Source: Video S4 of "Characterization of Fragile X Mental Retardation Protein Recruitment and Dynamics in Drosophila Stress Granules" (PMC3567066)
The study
The authors use cultured Drosophila Schneider cells and fly ovaries to study the RNA-binding protein dFMRP and stress granules, cytoplasmic bodies that form when cells are stressed. They delete individual domains of dFMRP and ask what each contributes to the protein's localization and dynamics.

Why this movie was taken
It is one of a set of live recordings of full-length or domain-deleted dFMRP fused to GFP. Here Schneider cells were transfected for 48 h with GFP-ΔRGG, which lacks the RGG box (residues 470-507), an RNA-binding motif. Green is the GFP fusion protein; there is no separate stress granule marker. Arsenite (0.5 mM), used as the stress, was added and confocal recording began immediately. Single panel, one image about every 3 min for about 1.5 h; the printed clock runs from 0 to 5222 s. No scale bar is visible in the frames supplied.

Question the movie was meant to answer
Does the distribution of dFMRP lacking the RGG box change within cells during arsenite treatment, and if so, in which cells, when and how?

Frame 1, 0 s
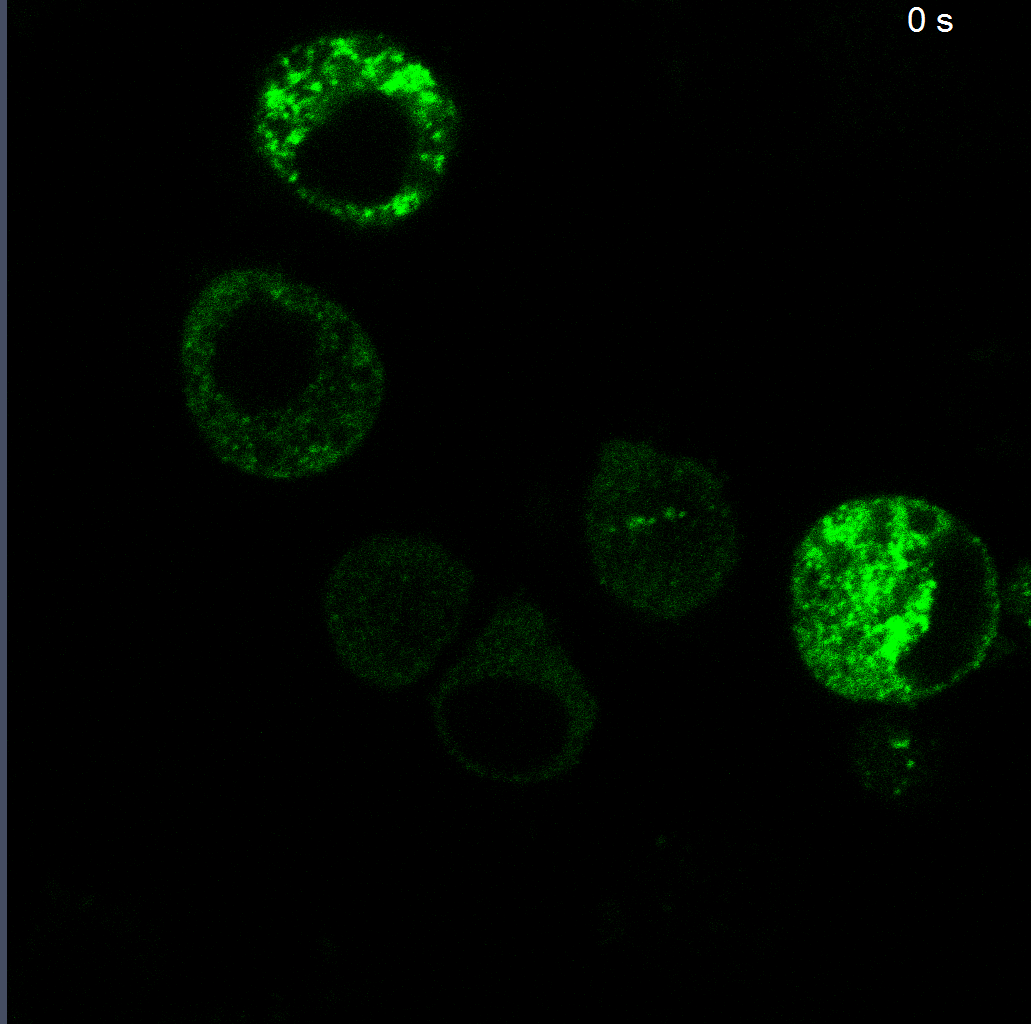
These Schneider cells are making GFP-ΔRGG, a dFMRP that lacks the RGG box but keeps its other RNA- and protein-binding regions, including the KH domains. dFMRP normally travels with cytoplasmic mRNPs and polysomes and represses translation of its targets. In other work, arsenite triggers eIF2α phosphorylation, initiation stalls, ribosomes run off, and the released mRNPs condense with RNA-binding proteins into stress granules. The experiment asks whether dFMRP can still redistribute this way without its RGG box.

At time zero the protein is cytoplasmic and largely absent from the big dark area in several cells, most likely the nucleus. Expression varies widely, as expected after transient transfection, and the distribution varies with it. The two strongest expressers already hold many granules, partly merged into clumps, some beside the nucleus. An intermediate cell is finely grained, two weak cells look almost diffuse, and two other dim cells carry only a few puncta against a diffuse pool.

Arsenite has barely had time to act, so these assemblies probably predate it. Excess FMRP is known to form granules without stress, but with no second marker they could also be other mRNP bodies or aggregates. The diffuse, weakly expressing cells therefore offer the cleanest test of a stress response.

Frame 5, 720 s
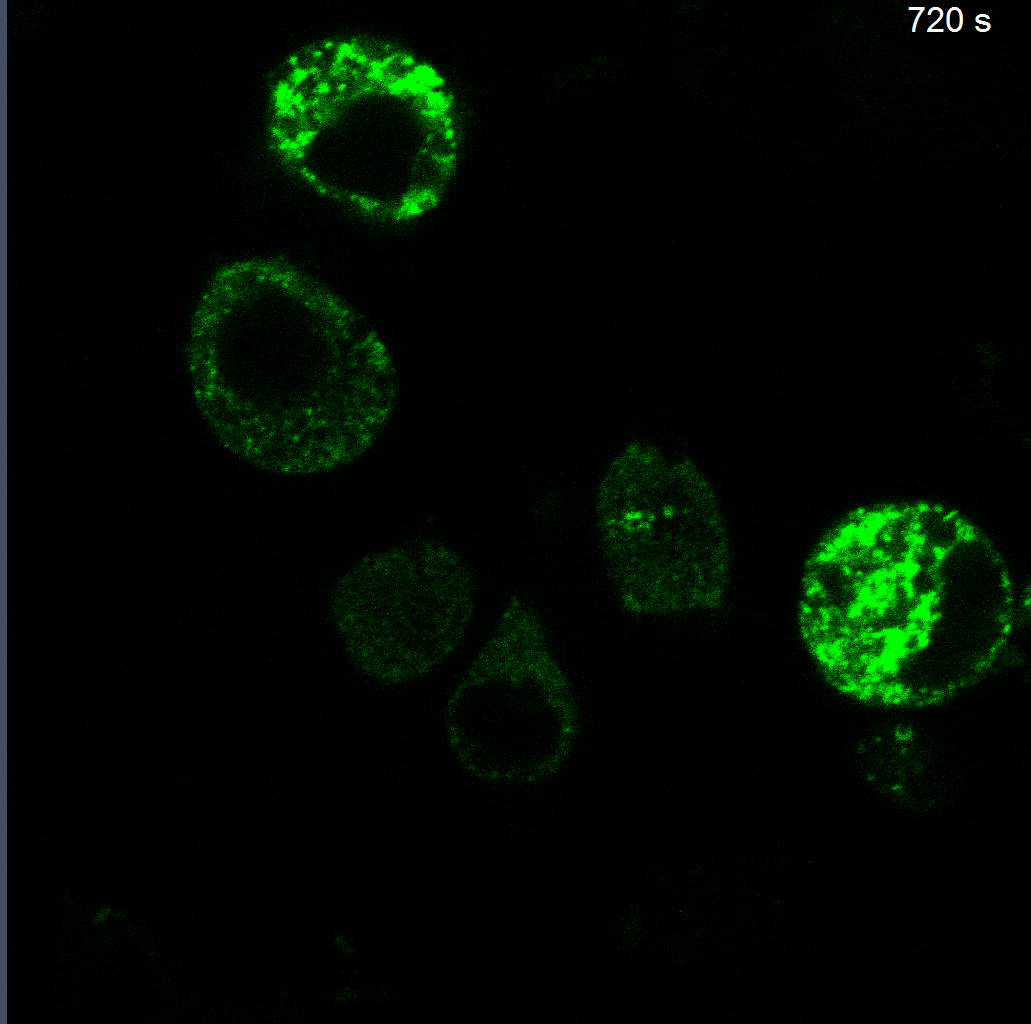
GFP-ΔRGG is condensing further in one cell, the strong expresser with the off-centre nucleus. Its hazy cytoplasm gradually resolves into separate grains with darker gaps, and beads line the thin cytoplasmic rim around the nucleus. The beads show by 180 s and the coarsening is clearest by 540-720 s. This fits soluble protein or small mRNPs joining larger assemblies as arsenite releases mRNAs from polysomes, and would mean the RGG box is not essential for that step. Its nuclear profile keeps its size meanwhile, so a change of slice is a weaker explanation here, though clipped signal hides changes inside the clumps.

The other strong expresser does not follow. Its clumps and the spaces between them keep their proportions, and the whole cell simply brightens. Signal rises in every cell, by about 17-40% and including the diffuse ones, so brighter grains alone are not recruitment. A gradual focus change or cells contracting could both raise it.

The intermediate cell becomes slightly grainier. Of the two nearly diffuse cells, the rounded one stays so; the teardrop-shaped one shows only faint specks around its nucleus, too weak to call granules yet. It and the dim cell with a row of puncta also narrow, by 10-20% in section, perhaps through altered adhesion or cytoskeleton, which could itself concentrate the signal.

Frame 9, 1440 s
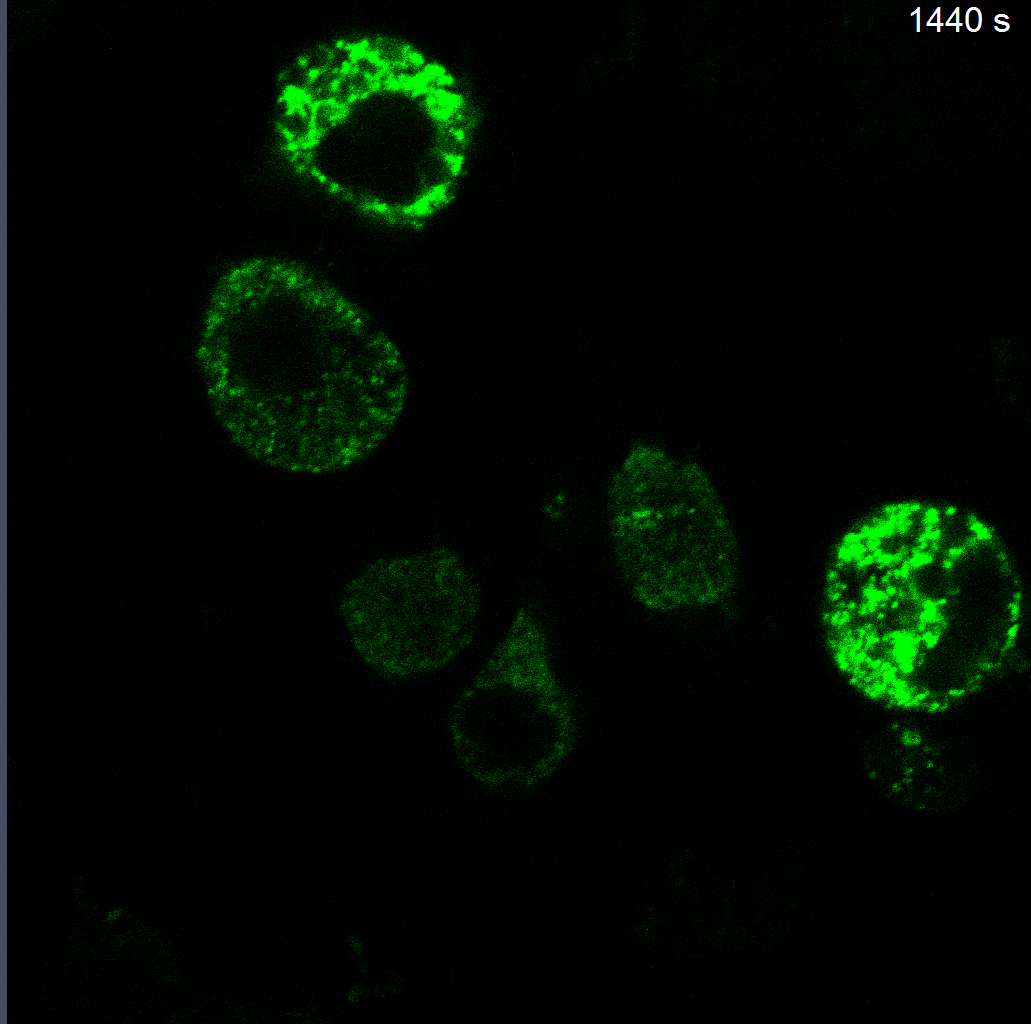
GFP-ΔRGG keeps condensing in the strong expresser with the off-centre nucleus, where clumps become more sharply bounded, the haze between them falls and the beads in the thin cytoplasm beside the nucleus enlarge. Recruitment, fusion or both could do this; three-minute sampling cannot separate them. A rounded granule-free space also appears between its nucleus and its clumps by 1440 s.

The intermediate expresser's fine grain sharpens into many small, separate puncta throughout the cytoplasm, but the haze between them does not thin. Puncta brighten above an almost unchanged floor, which could be local mRNP condensation or a better-focused slice. Its dark nuclear area is already shrinking and hazing, which favours some slice change. The other strong expresser again brightens throughout, so its clumps look larger without darker gaps forming.

The rounded weak cell has brightened by more than half since 0 s yet remains nearly diffuse, with only a faint brighter patch at one edge. The specks around the nucleus of its teardrop-shaped neighbour persist as a faintly beaded rim, so they are probably real structure, but they do not grow into distinct granules. Condensation is therefore uneven between cells, perhaps through a concentration threshold or differing stress sensitivity. The very dim cell beside the strong expresser argues against protein level alone: it holds more puncta than at the start, though its section is also widening. The row of puncta in the other dim cell fades, through disassembly or loss of focus.

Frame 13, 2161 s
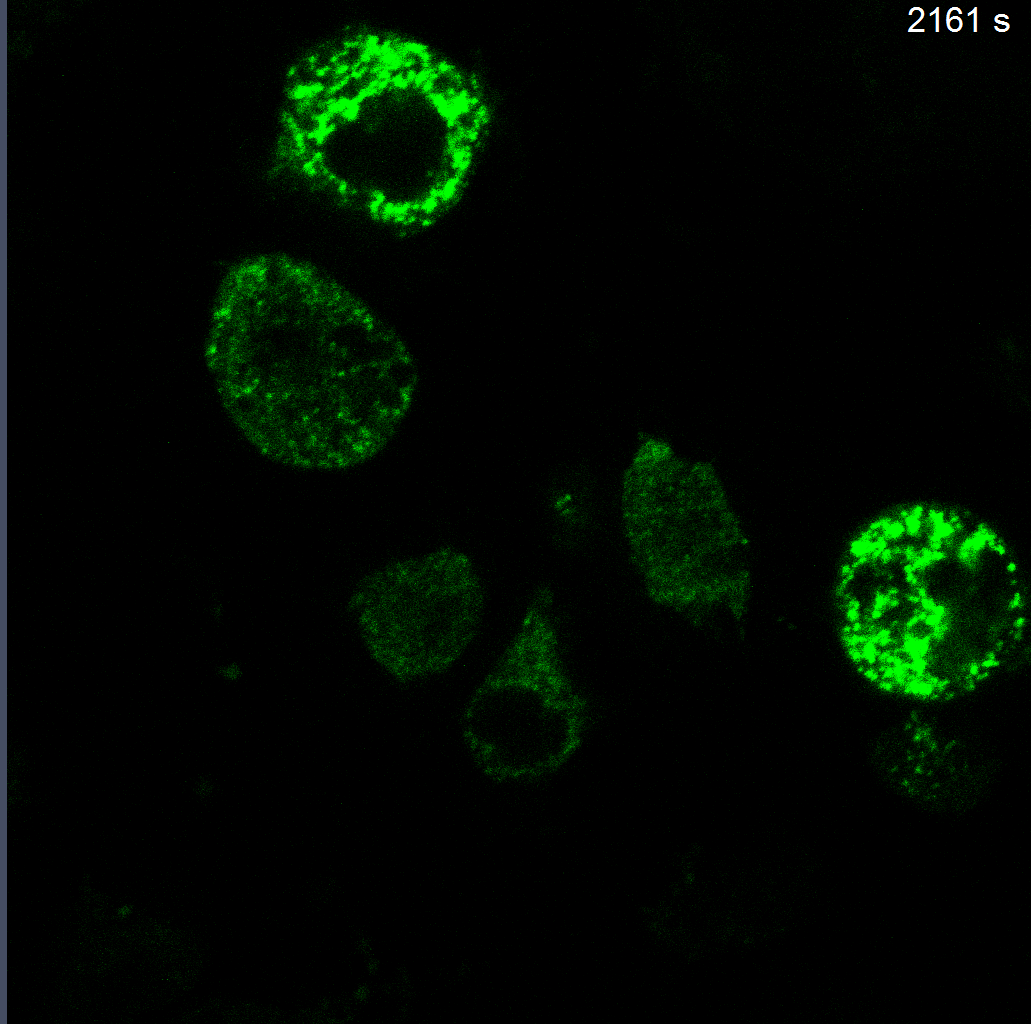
GFP-ΔRGG stays condensed in the stronger expressers, and its granules are still being rearranged. In the strong expresser with the off-centre nucleus, packed assemblies gradually resolve into more isolated clumps, with wider signal-poor spaces between them and discrete beads along the cell edge. Continued recruitment or local coalescence could do this, but the cell also looks slightly smaller in section, so part of the change may be a different optical slice.

That caution matters most for the intermediate cell: its nuclear area gradually fills with haze and puncta, and its fine grains look fewer and less crisp. Cytoplasm above or below the nucleus has probably come into the plane, so this is not good evidence for nuclear entry or granule loss.

The row of puncta in the dim cell disappears by about 1980 s while its edge becomes spiky; focus drift or dissolution remain possible. Both weakest cells stay diffuse at 36 min, so arsenite has not visibly driven ΔRGG into granules there.

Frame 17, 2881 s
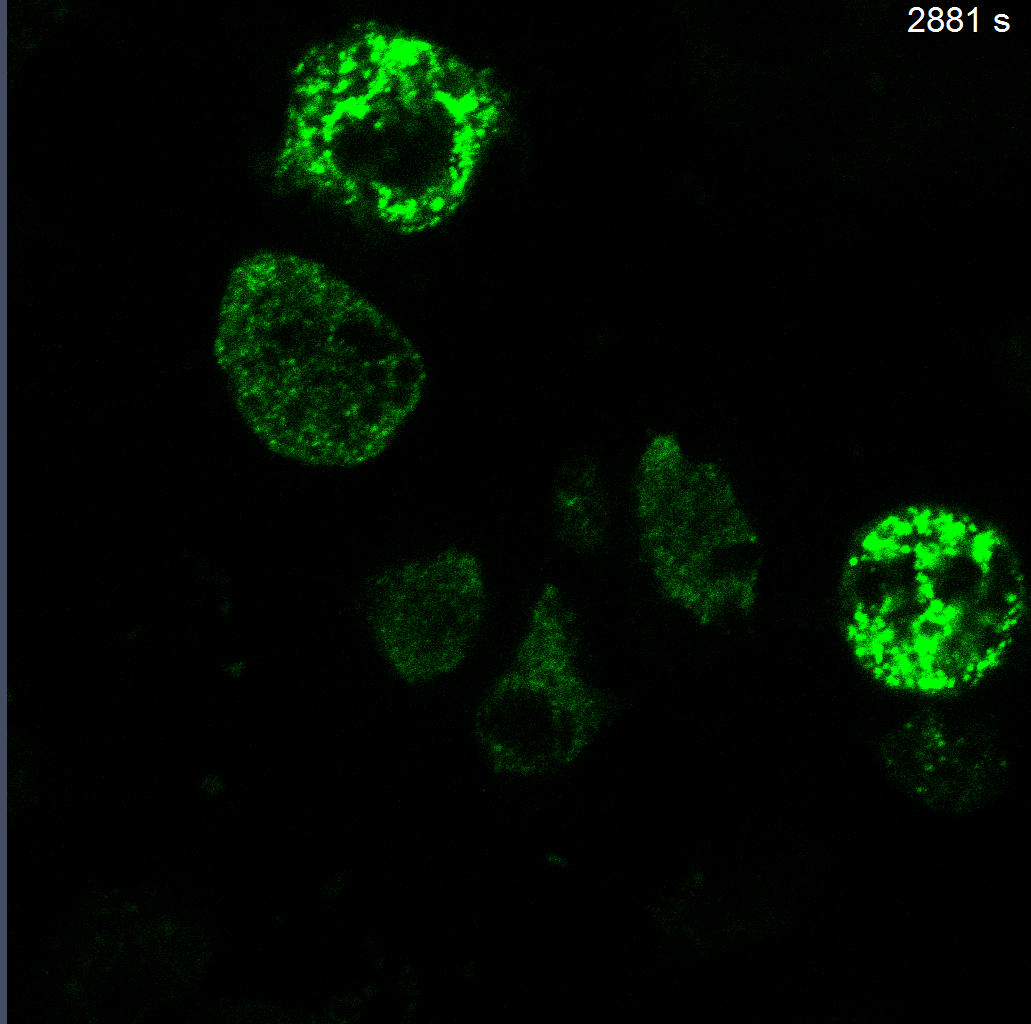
GFP-ΔRGG shows no clear new recruitment between 36 and 48 min. The stronger expressers keep their granules, which seem to have reached a plateau, and the weakest cells keep a dispersed pool. In both strong expressers the nuclear area shrinks or partly fills with haze, while the surrounding clumps stay similarly coarse. The intermediate cell now shows fine puncta almost evenly across its section, broken by rounded dark spaces that are probably vacuoles or other organelles.

A small dim neighbour broadens from a few specks into a diffuse profile over the same period. Such changes in several cells at once point to a shifting optical plane more than to nuclear entry or renewed assembly.

The rounded, teardrop-shaped and spiky-edged cells form no convincing granules. The spiky cell gains a dark recess from about 2500 s, perhaps an organelle or a membrane fold. The dim cell beside the strong expresser keeps scattered puncta, although its brightest cluster becomes less compact as its section widens, so another slice is the likeliest cause. Persistent diffuse signal in the weakest cells still fits a concentration threshold, but without a marker we cannot tell whether those cells formed stress granules lacking ΔRGG.

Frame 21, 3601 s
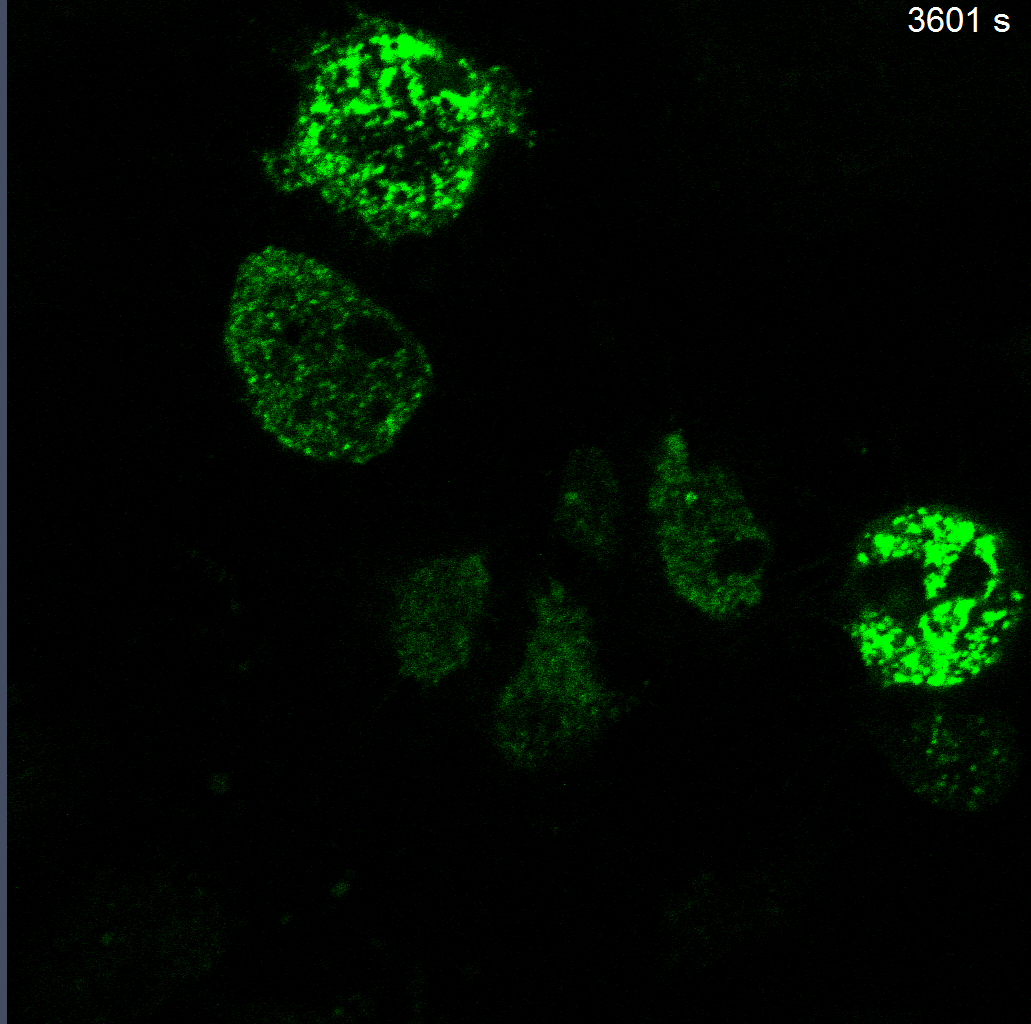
GFP-ΔRGG stays condensed in the strong expressers at 60 min, and the weakest cells still show no general assembly. The biggest change is probably a change of optical slice. In the strong expresser beside the intermediate cell, granules gradually cover the nuclear area, most clearly from 3421 s, while granule-bearing extensions emerge at its sides. The teardrop-shaped cell's nuclear area also fills with haze, and faint thin processes appear around other cells. The plane has probably dropped toward the substrate, where cytoplasm lies beneath the nucleus and adhesive extensions spread.

The other strong expresser keeps coarse clumps around increasingly well-defined dark spaces, perhaps vacuoles or nuclear lobes.

The spiky cell gains one small bright focus, faint at 3241 s and distinct through 3601 s. It could be a late granule, but that cell held puncta earlier, so one may have returned to focus. The dim cell beside the strong expresser shows more puncta, spread over a section that has kept widening, so these too may be granules entering the plane rather than new ones. The rounded weak cell remains diffuse.

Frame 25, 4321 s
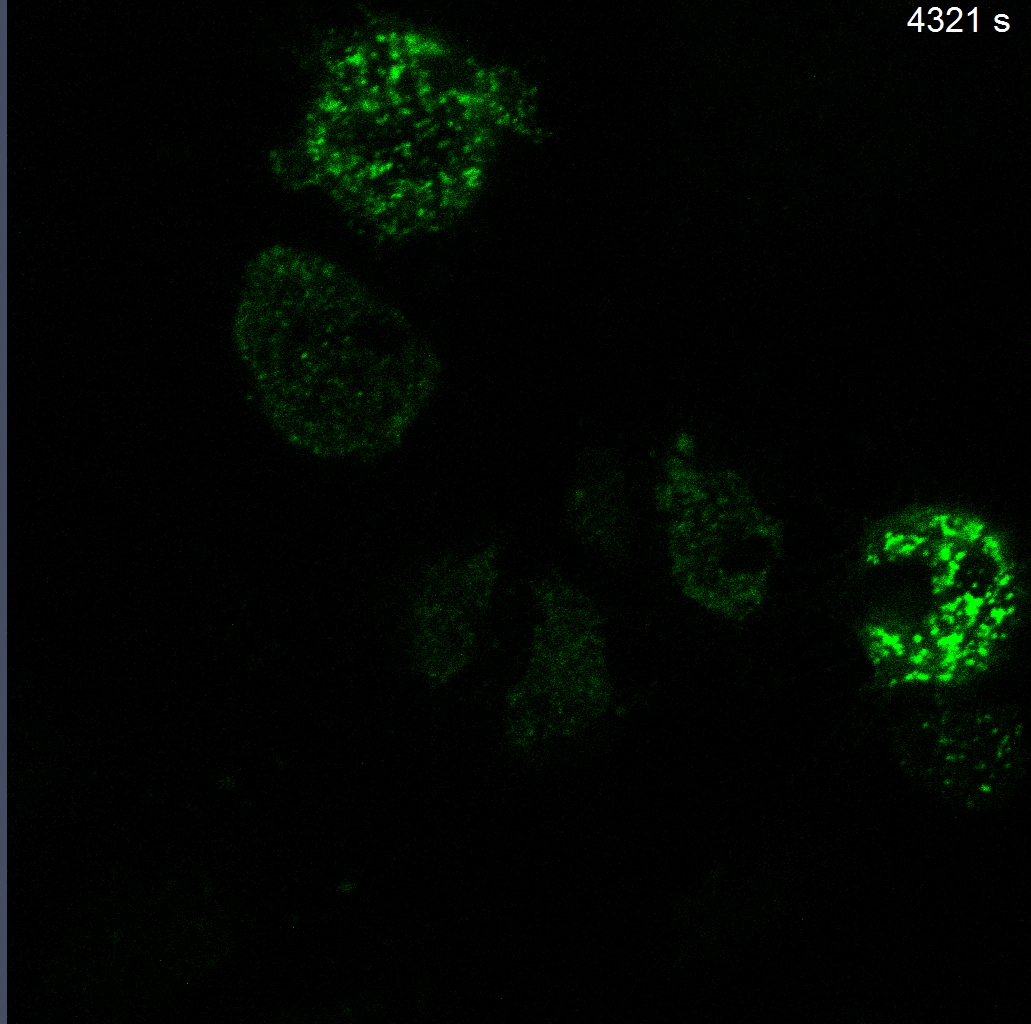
GFP-ΔRGG granules persist at 72 min, with no convincing new assembly or dissolution. Signal falls in nearly all the cells together, slowly from 3781 s and most steeply by 4321 s, while their outlines stay much the same. If granules were releasing protein, the haze between them should rise, but in the intermediate cell and the strong expresser beside it, haze and puncta fade together. Loss from the focal plane, probably as it nears the cell underside, explains this better than protein turnover; bleaching may add to it, although the late acceleration fits bleaching alone less well.

As clipping eases, the strong expressers' clumps resolve into many separate granules, so this is not evidence of fragmentation. In the far strong expresser, the smaller dark space fills with granules while the larger one persists, also consistent with a new slice.

The spiky cell's bright focus is still visible at 4141 s and merges into the fading cytoplasm by 4321 s. It dims along with its whole cell, so its loss does not show that a granule dissolved. The dim cell beside the strong expresser keeps its puncta, and the rounded and teardrop-shaped cells remain diffuse.

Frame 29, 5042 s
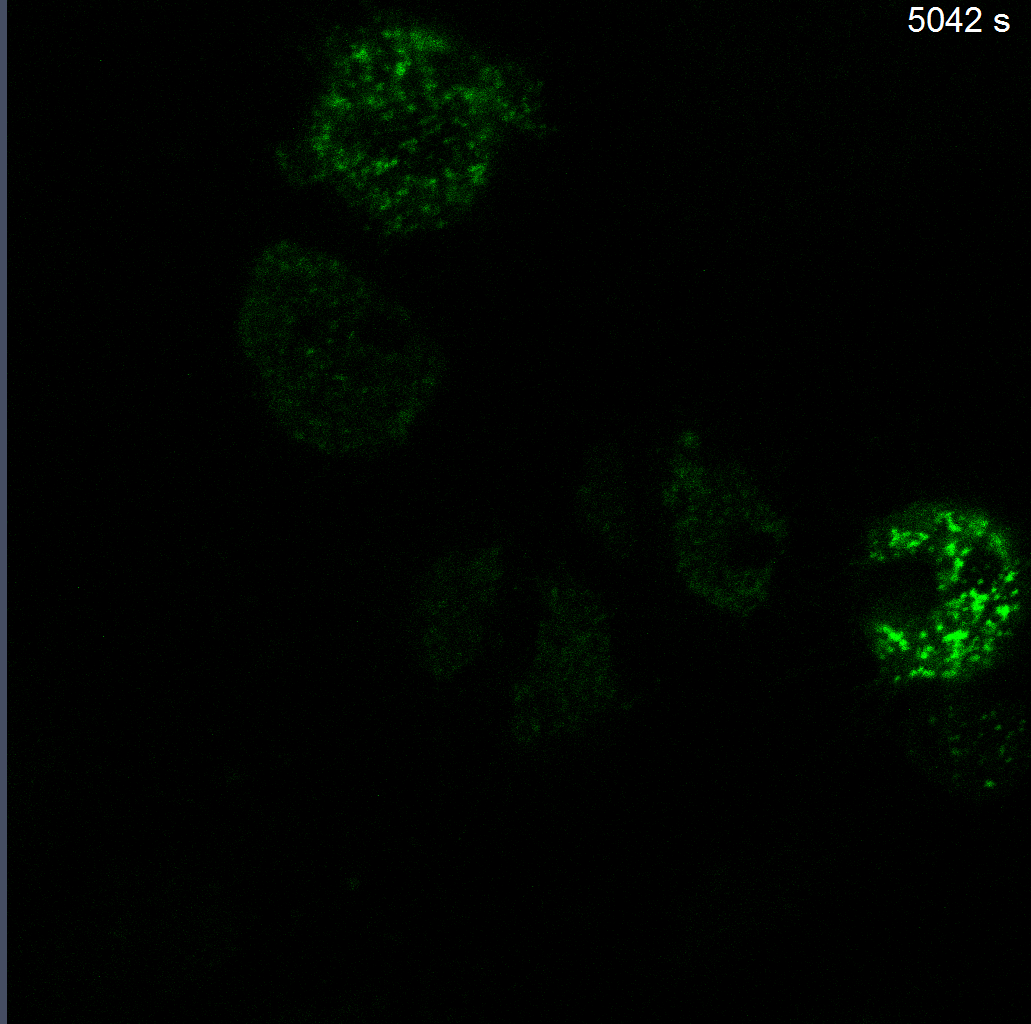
GFP-ΔRGG granules hold their places in the strong expressers to 84 min, with no convincing assembly or dissolution. In the far strong expresser, the same clumps surround the same two dark spaces throughout these 12 minutes, so the large assemblies are barely moving or fusing. That says nothing about how fast individual molecules exchange within them, which would need photobleaching recovery.

Signal keeps falling in nearly every cell until 4861 s, when granules also blur, and then the granules partly sharpen by 5042 s in both strong expressers and the dim cell beside the far one. The intermediate cell likewise looks almost diffuse before a few puncta return. Recovery within one interval, shared across cells, fits a wandering focal plane better than dispersal and reassembly; the incomplete return leaves room for bleaching as well.

The rounded, teardrop-shaped and spiky cells remain diffuse, though their signal is now too faint to exclude small granules. The best evidence for ΔRGG redistribution therefore remains the early coarsening in the far strong expresser, where haze gave way to clumps.

